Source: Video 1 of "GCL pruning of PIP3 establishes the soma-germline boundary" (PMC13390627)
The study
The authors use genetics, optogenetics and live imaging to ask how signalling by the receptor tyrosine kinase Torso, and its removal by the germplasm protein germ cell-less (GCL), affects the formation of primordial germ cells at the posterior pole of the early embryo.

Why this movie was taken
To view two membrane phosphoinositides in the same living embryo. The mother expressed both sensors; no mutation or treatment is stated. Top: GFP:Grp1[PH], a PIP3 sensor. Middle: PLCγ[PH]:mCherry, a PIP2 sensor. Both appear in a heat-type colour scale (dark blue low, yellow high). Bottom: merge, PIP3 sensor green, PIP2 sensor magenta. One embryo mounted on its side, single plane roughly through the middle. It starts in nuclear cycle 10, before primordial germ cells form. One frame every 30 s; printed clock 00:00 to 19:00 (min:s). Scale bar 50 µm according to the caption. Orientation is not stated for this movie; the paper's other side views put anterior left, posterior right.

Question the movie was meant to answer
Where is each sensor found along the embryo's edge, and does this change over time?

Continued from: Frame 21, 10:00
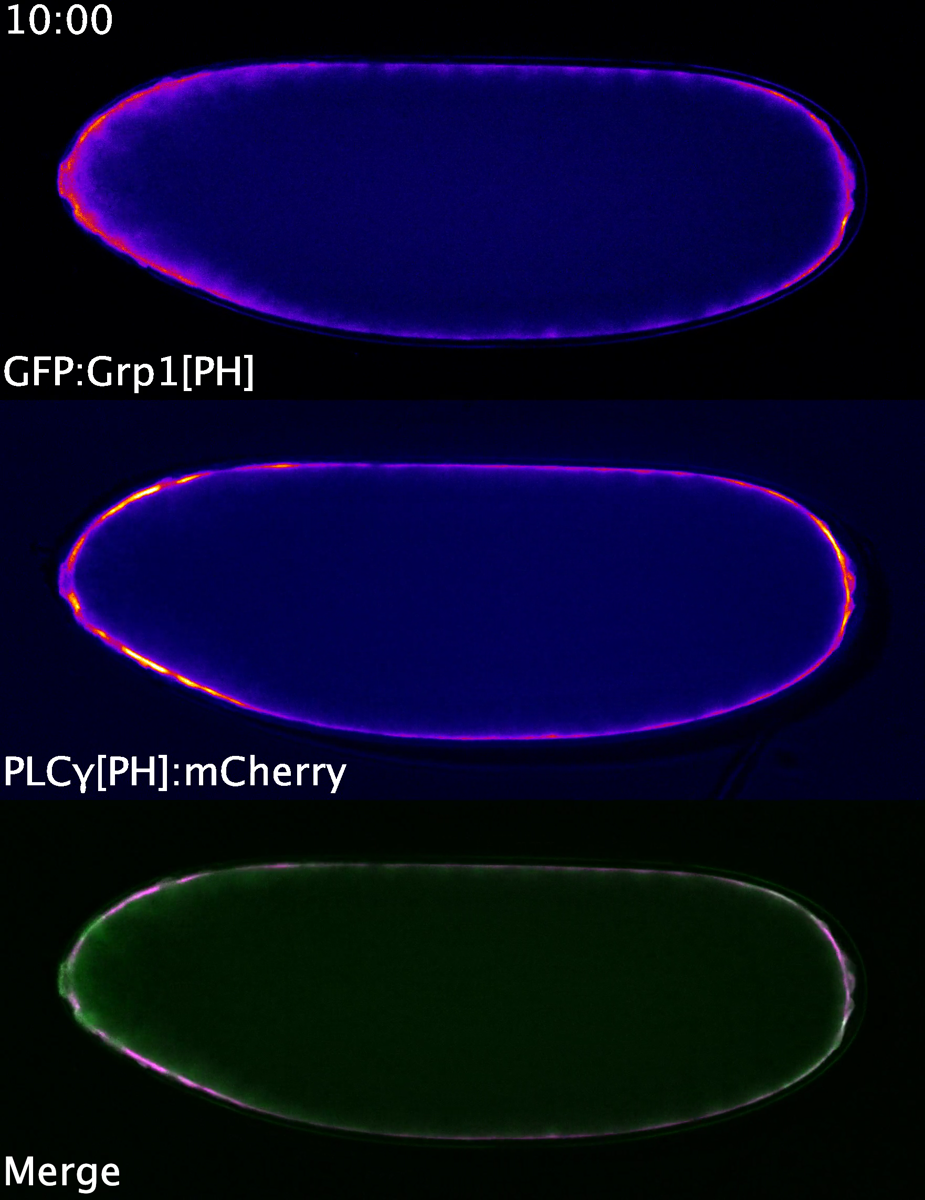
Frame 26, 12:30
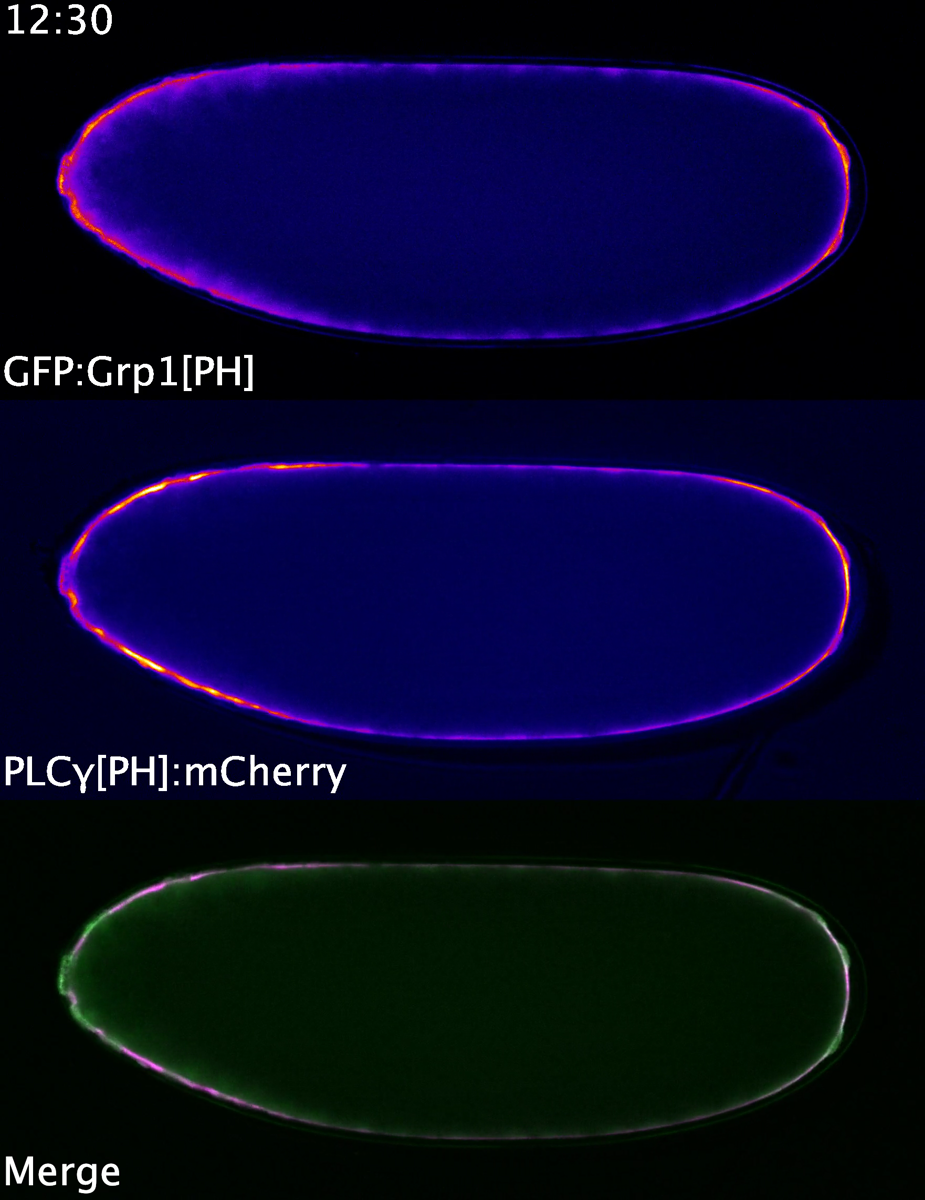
The posterior cortex completes its flattening and then starts to bulge again. The pole buds shrink through 11:00 and merge into a smooth contour by 11:30–12:00, so they have been drawn back rather than pinched off, unless some left the plane. From other work, pole buds can regress at mitosis and re-form in the next cycle; that would fit, though nuclei are unlabelled. By 12:30 low bulges reappear at both shoulders of the posterior pole.

Both sensors brighten along the smooth posterior membrane, so PIP3 is no longer only modest there. Cortex on the posterior flanks slides toward the pole by about 2% of embryo length, which with the retracting buds may gather membrane into the plane. The new bulges are PIP3-rich while PIP2 is strongest on the cortex between and beside them, so lipid turnover probably differs locally.

The anterior surface stays bumpy, with a notch beside the tip. The anterior flow has ended: from about 11:30 the shoulder cortex begins to move posteriorly, reaching about 1% of embryo length per minute by 12:30, and the PIP2 streaks on the anterior flanks lengthen posteriorly.

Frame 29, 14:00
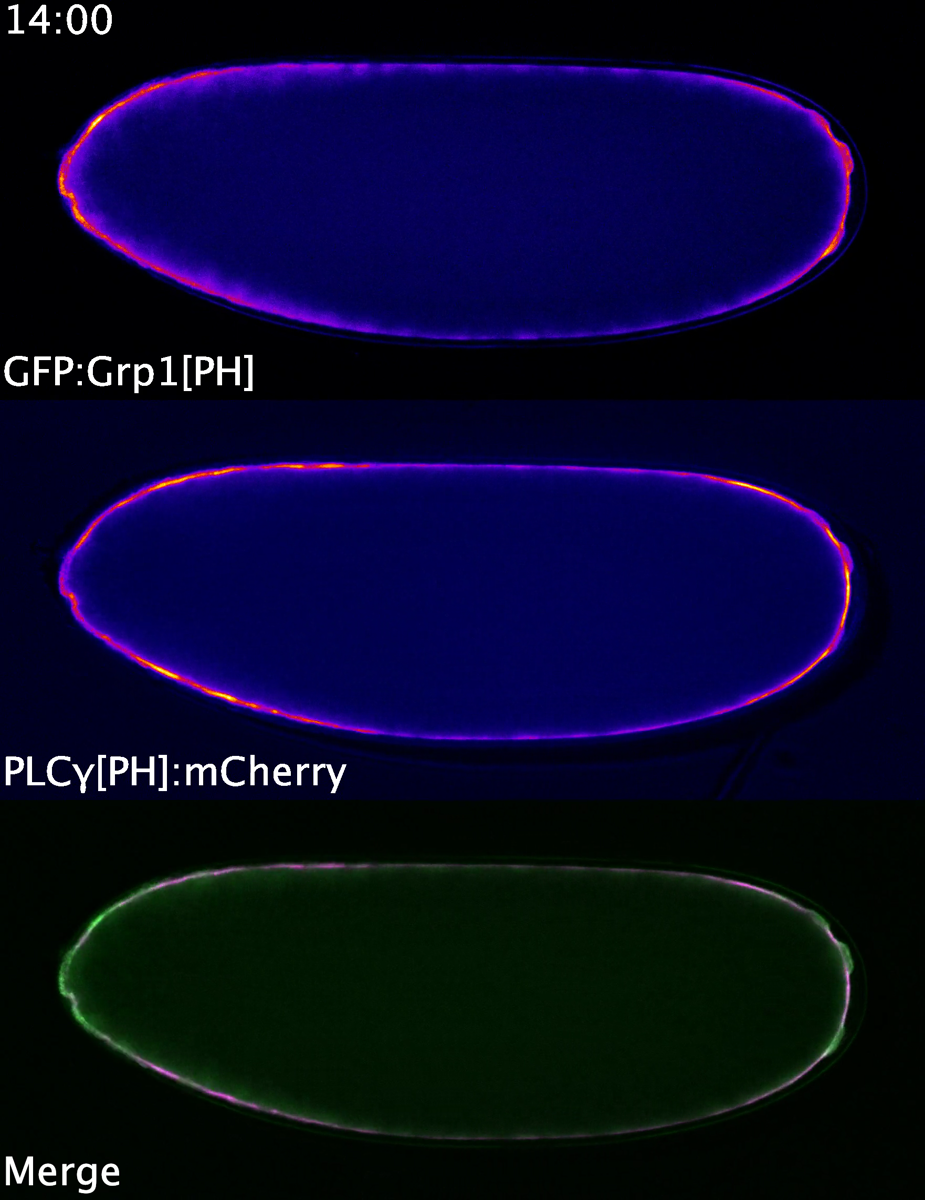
The posterior cortex pushes out its new pole buds while PIP2-rich cortex near the anterior drifts back toward mid-embryo. The bulges seen at 12:30 grow steadily into low domes on both shoulders of the pole, and one shoulder gains a second dome by 14:00. All still appear attached. PIP3 sensor outlines the domes, whereas PIP2 sensor is weaker over them and strongest on the cortex between them and on one adjacent flank.

On both anterior flanks, PIP2 streaks slide posteriorly by about 2% of embryo length and dim, as the posterior flow that began around 11:30 gathers speed. Anterior PIP3 does not fall: it sharpens at the membrane, and the haze beneath the tip thins, perhaps because sensor rebinds or cytoplasm moves away.

This repeats the opening combination of anterior PIP2 loss, posterior drift and bud growth. That earlier flow was already running at 00:00 and stopped by about 03:30, whereas this one is still accelerating, so the rhythm takes at least 12 minutes. A cell-cycle-linked cortex would fit, though nuclei remain unlabelled.

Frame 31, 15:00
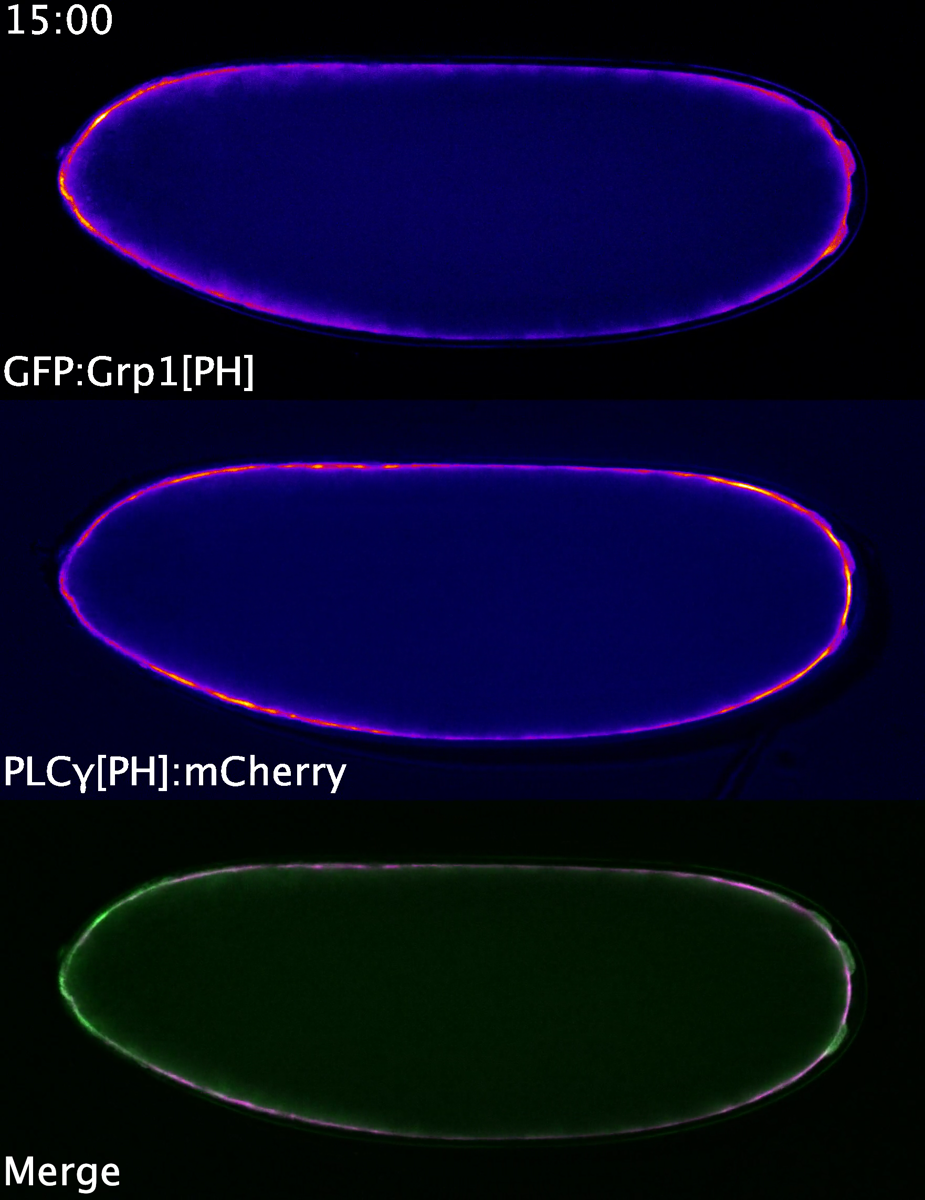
The cortex continues the same phase, with posterior flow along the anterior flanks and outward growth of the pole buds. PIP2 streaks on both anterior flanks slide posteriorly by roughly another 2% of embryo length, and the stretch on one flank breaks into short dashes, while PIP2 sensor thins over the anterior shoulders. Fine PIP3 features on the flanks slide with them, yet the PIP3 cap as a whole stays bright around the tip. PIP3 is therefore probably replenished there by local synthesis as the cortex beneath moves out. The PIP3 sensor haze beneath the flanks also reaches slightly further posteriorly, suggesting that the underlying cytoplasm shifts too.

The notch beside the anterior tip opens out and the contour smooths, as expected if the cortex there is being stretched or is relaxing.

At the posterior, the domes on both shoulders become rounder and more prominent but remain attached. PIP3 sensor outlines them, strongest at one outer base, while PIP2 sensor stays highest in the cortex between and beside them.

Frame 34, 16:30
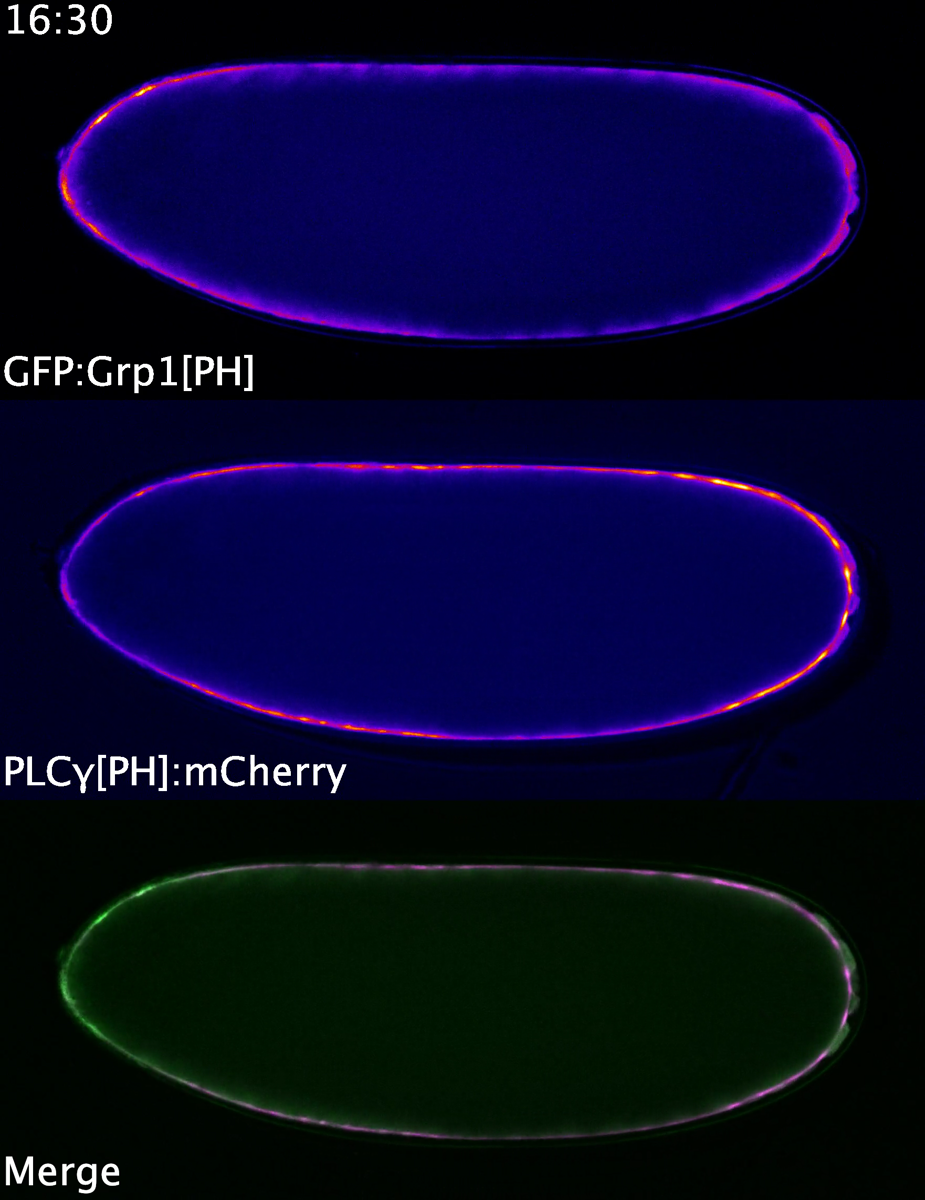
The cortical flow away from the anterior continues, and the posterior cortex adds a bud between its two shoulder groups. PIP2 streaks on both anterior flanks slide about another 4% of embryo length toward mid-embryo, leaving the anterior shoulders with little PIP2 sensor. PIP2 sensor also brightens along the posterior flanks toward mid-embryo, but the streaks there do not travel that way: they hold still or drift about 0.5–1.5% posteriorly. The flow is therefore one-sided, from the anterior into slower posterior cortex, and PIP2 gain on the posterior flanks needs compression or local enrichment. Cortical contraction toward the middle is established for cycles 4–6 (PMC10645513), so this could be a later, asymmetric relative of it.

The anterior PIP3 cap stays around the tip but dims there by about 20%, while PIP3 rises along the flanks. Bright PIP3 spots on one shoulder shift slightly posteriorly, so some PIP3-rich membrane may be carried along or made there while the cap is maintained.

At the pole, a small dome emerges by 16:30, separated from one shoulder by a cleft. The PIP2 line beneath breaks into spots, probably at bud bases, while PIP3 fills the domes more evenly and dims at the outer base. The buds still appear attached.

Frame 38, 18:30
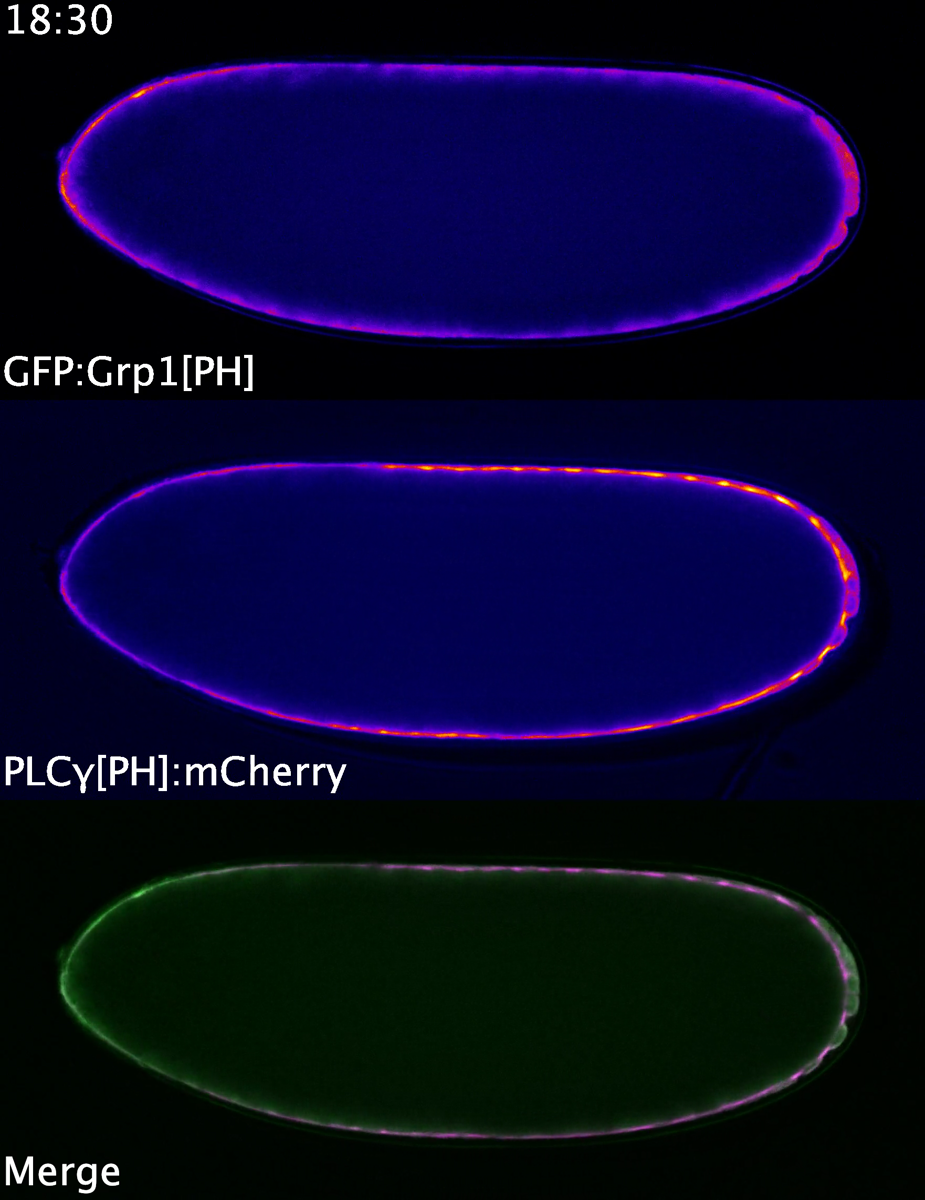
The cortical flow brings PIP2-rich cortex from the anterior toward mid-embryo and is slowing from the anterior end first. PIP2 streaks between the anterior flanks and mid-embryo slide about 4% of embryo length posteriorly, while cortex on the shoulders has stopped. Streaks on the posterior flanks move less than 1%, also posteriorly, so the dim mid-embryo gap is filled by arriving cortex and by brightening in place. On one flank the streaks become a row of fairly regular beads, about 4% of embryo length apart, from mid-embryo to the posterior, perhaps folds between neighbouring actin caps, although caps and nuclei are unlabelled.

The anterior shoulders lose still more PIP2 sensor and some PIP3 sensor, while PIP3 rises at mid-embryo, so PIP3 is becoming less polar. One PIP3 spot on the shoulder fades and another persists; both hold nearly still, as the cortex there does. They could therefore still be features of the cortex, such as folds, as well as sites of local production.

At the posterior, the buds enlarge and crowd into a nearly continuous layer, still split by a cleft. PIP2 sensor is strongest beneath them, while PIP3 sensor remains in the buds. Narrowing bases could explain this, but complete separation is not resolved.

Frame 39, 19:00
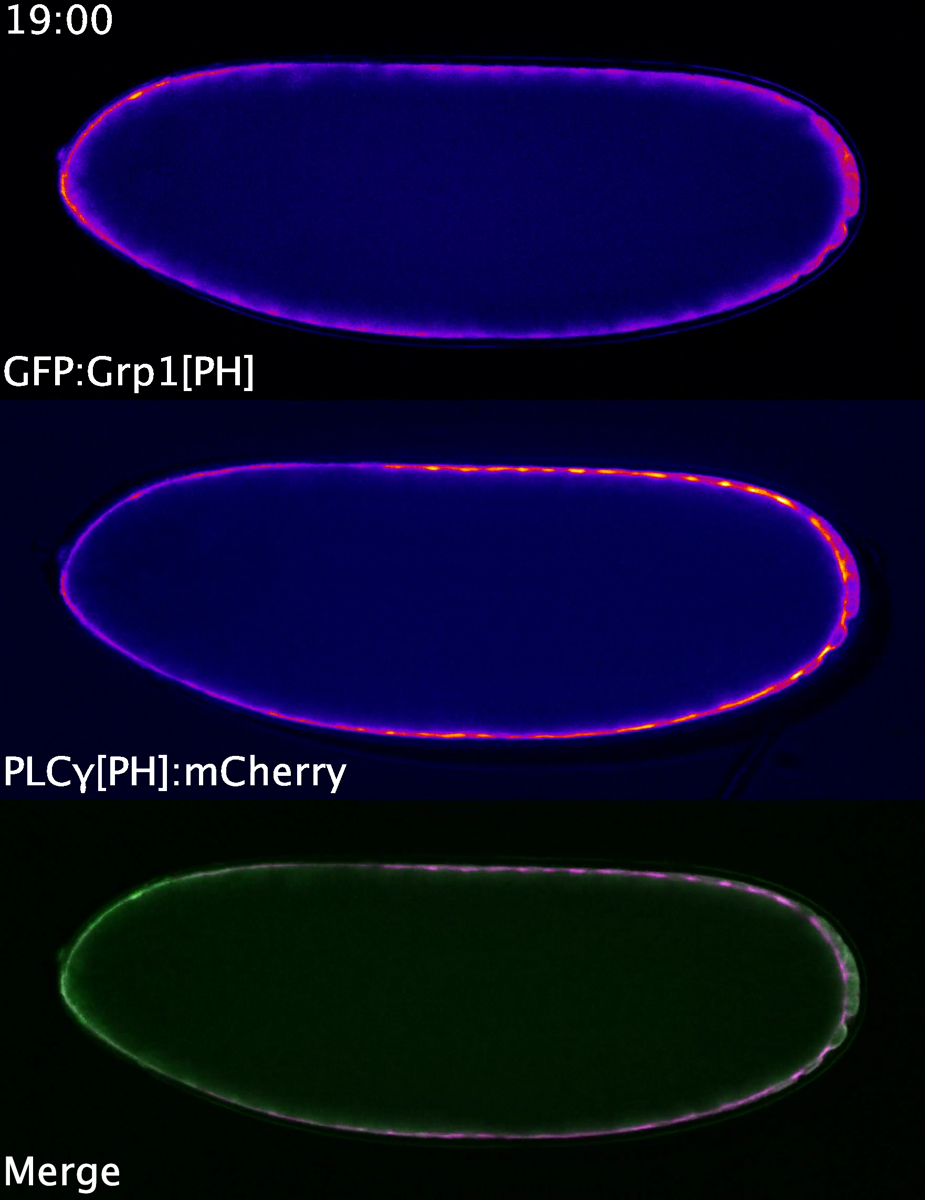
The cortical flow has ended over the anterior shoulders, where the cortex creeps back toward the tip by up to 0.5% of embryo length, but it persists more slowly farther along. PIP2 beads just anterior to mid-embryo still move posteriorly by 0.6–0.9% in this half minute while those nearer the posterior barely move, so the cortex probably still compresses toward mid-embryo. The anterior PIP3 cap and posterior bud layer hold their pattern. Buds remain PIP3-positive, with PIP2 sensor strongest beneath them, and their separation is still unresolved, so this movie does not show completed germ cells.

Across the movie, PIP3 sensor is persistently enriched around the anterior tip and also marks the pole buds, but its polarity weakens: the tip goes from about four times the mid-embryo level to less than twice, as the tip dims and the flanks rise. PIP2 redistributes: the anterior loses, regains and loses it again as the cortex shifts and buds form, regress and re-form. PIP3 is therefore not simply following PIP2 supply; local PI3-kinase or PTEN activity probably sets it. Whether Torso and GCL control that balance needs perturbation to test.

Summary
The embryo is a syncytium whose shared plasma membrane carries both phosphoinositides; PI3-kinase makes PIP3 from PIP2 and PTEN reverses this. PIP3 sensor is strongest around the anterior tip at 00:00 and stays enriched there to 19:00, but from about 13:00 it rises along the flanks and then dims at the tip, so its polarity weakens. PIP2 sensor starts around the whole edge, then redistributes with the moving cortex. Fine features of both sensors slide posteriorly until about 03:30, anteriorly along most of the embryo from about 04:30 to 10:30, and posteriorly again from about 11:30. PIP2 fades anteriorly and favours the posterior flanks by 03:00, returns to the anterior shoulders by 07:00–10:00, and by 19:00 lines the mid-embryo and posterior in streaks and beads, leaving the anterior dim. The shared sliding shows cortical flow, though local lipid turnover probably contributes.

Posterior buds grow until about 04:00, shrink with only a slight rebound near 09:00–09:30, and are drawn back by 11:30–12:00. New domes appear at 12:30 and crowd into a bud layer by 18:30. These buds are PIP3-positive, with PIP2 sensor strongest beneath them; their separation is never resolved. Bud size and anterior PIP2 return to the same phase after roughly 14–15 minutes, probably reflecting the nuclear cycle, but nuclei are unlabelled.

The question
The movie answers this clearly for sensor position in one embryo, but not for cause. PIP3 sensor is polar: a persistent anterior cap, about four times the mid-embryo level at 00:00 but less than twice by 19:00, with a weaker posterior domain that marks the buds and is brightest near 12:00, just after they are drawn back. PIP2 sensor occupies the whole edge at 00:00 but shifts: posterior-biased at 05:30, high on the anterior shoulders and posterior at 10:00, and high from mid-embryo to the posterior at 19:00. The two therefore overlap at times but are controlled at least partly separately. A single plane without a neutral membrane marker cannot exclude folding as the source of some bright stretches, Grp1[PH] can also depend on Arf6 in cultured cells (PMC12293965), and nothing here tests Torso or GCL.

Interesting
1. PIP2-rich cortex slides back and forth, at up to about 3% of embryo length per minute, while the PIP3 cap stays. Fine PIP3 features move with the cortex, so local synthesis may keep refilling the cap. I am confident of the movement, less of its cause. Image myosin, histone and a neutral membrane marker together, then inhibit Rho kinase.

2. PIP2 sensor is weaker over buds than beneath them, while buds remain PIP3-positive. Bud membrane may have distinct lipid turnover, or folded bases may concentrate PIP2 sensor. The pattern is clear late (19:00), its meaning uncertain. Normalise to a membrane marker in 3D, and inhibit PI3-kinase or reduce PTEN while scoring buds.

3. PIP3 sensor haze beneath the anterior thins by 03:00, deepens to about 11:00 as the cap becomes less sharp, then thins again by 16:00–17:00, rising and falling with the cortical flow toward and away from the tip. Sensor may leave and rebind the membrane, or yolk-poor cytoplasm may move. The cycle is clear, its cause tentative. Compare with free fluorescent protein and a PIP3-binding-dead Grp1[PH], alongside histone.

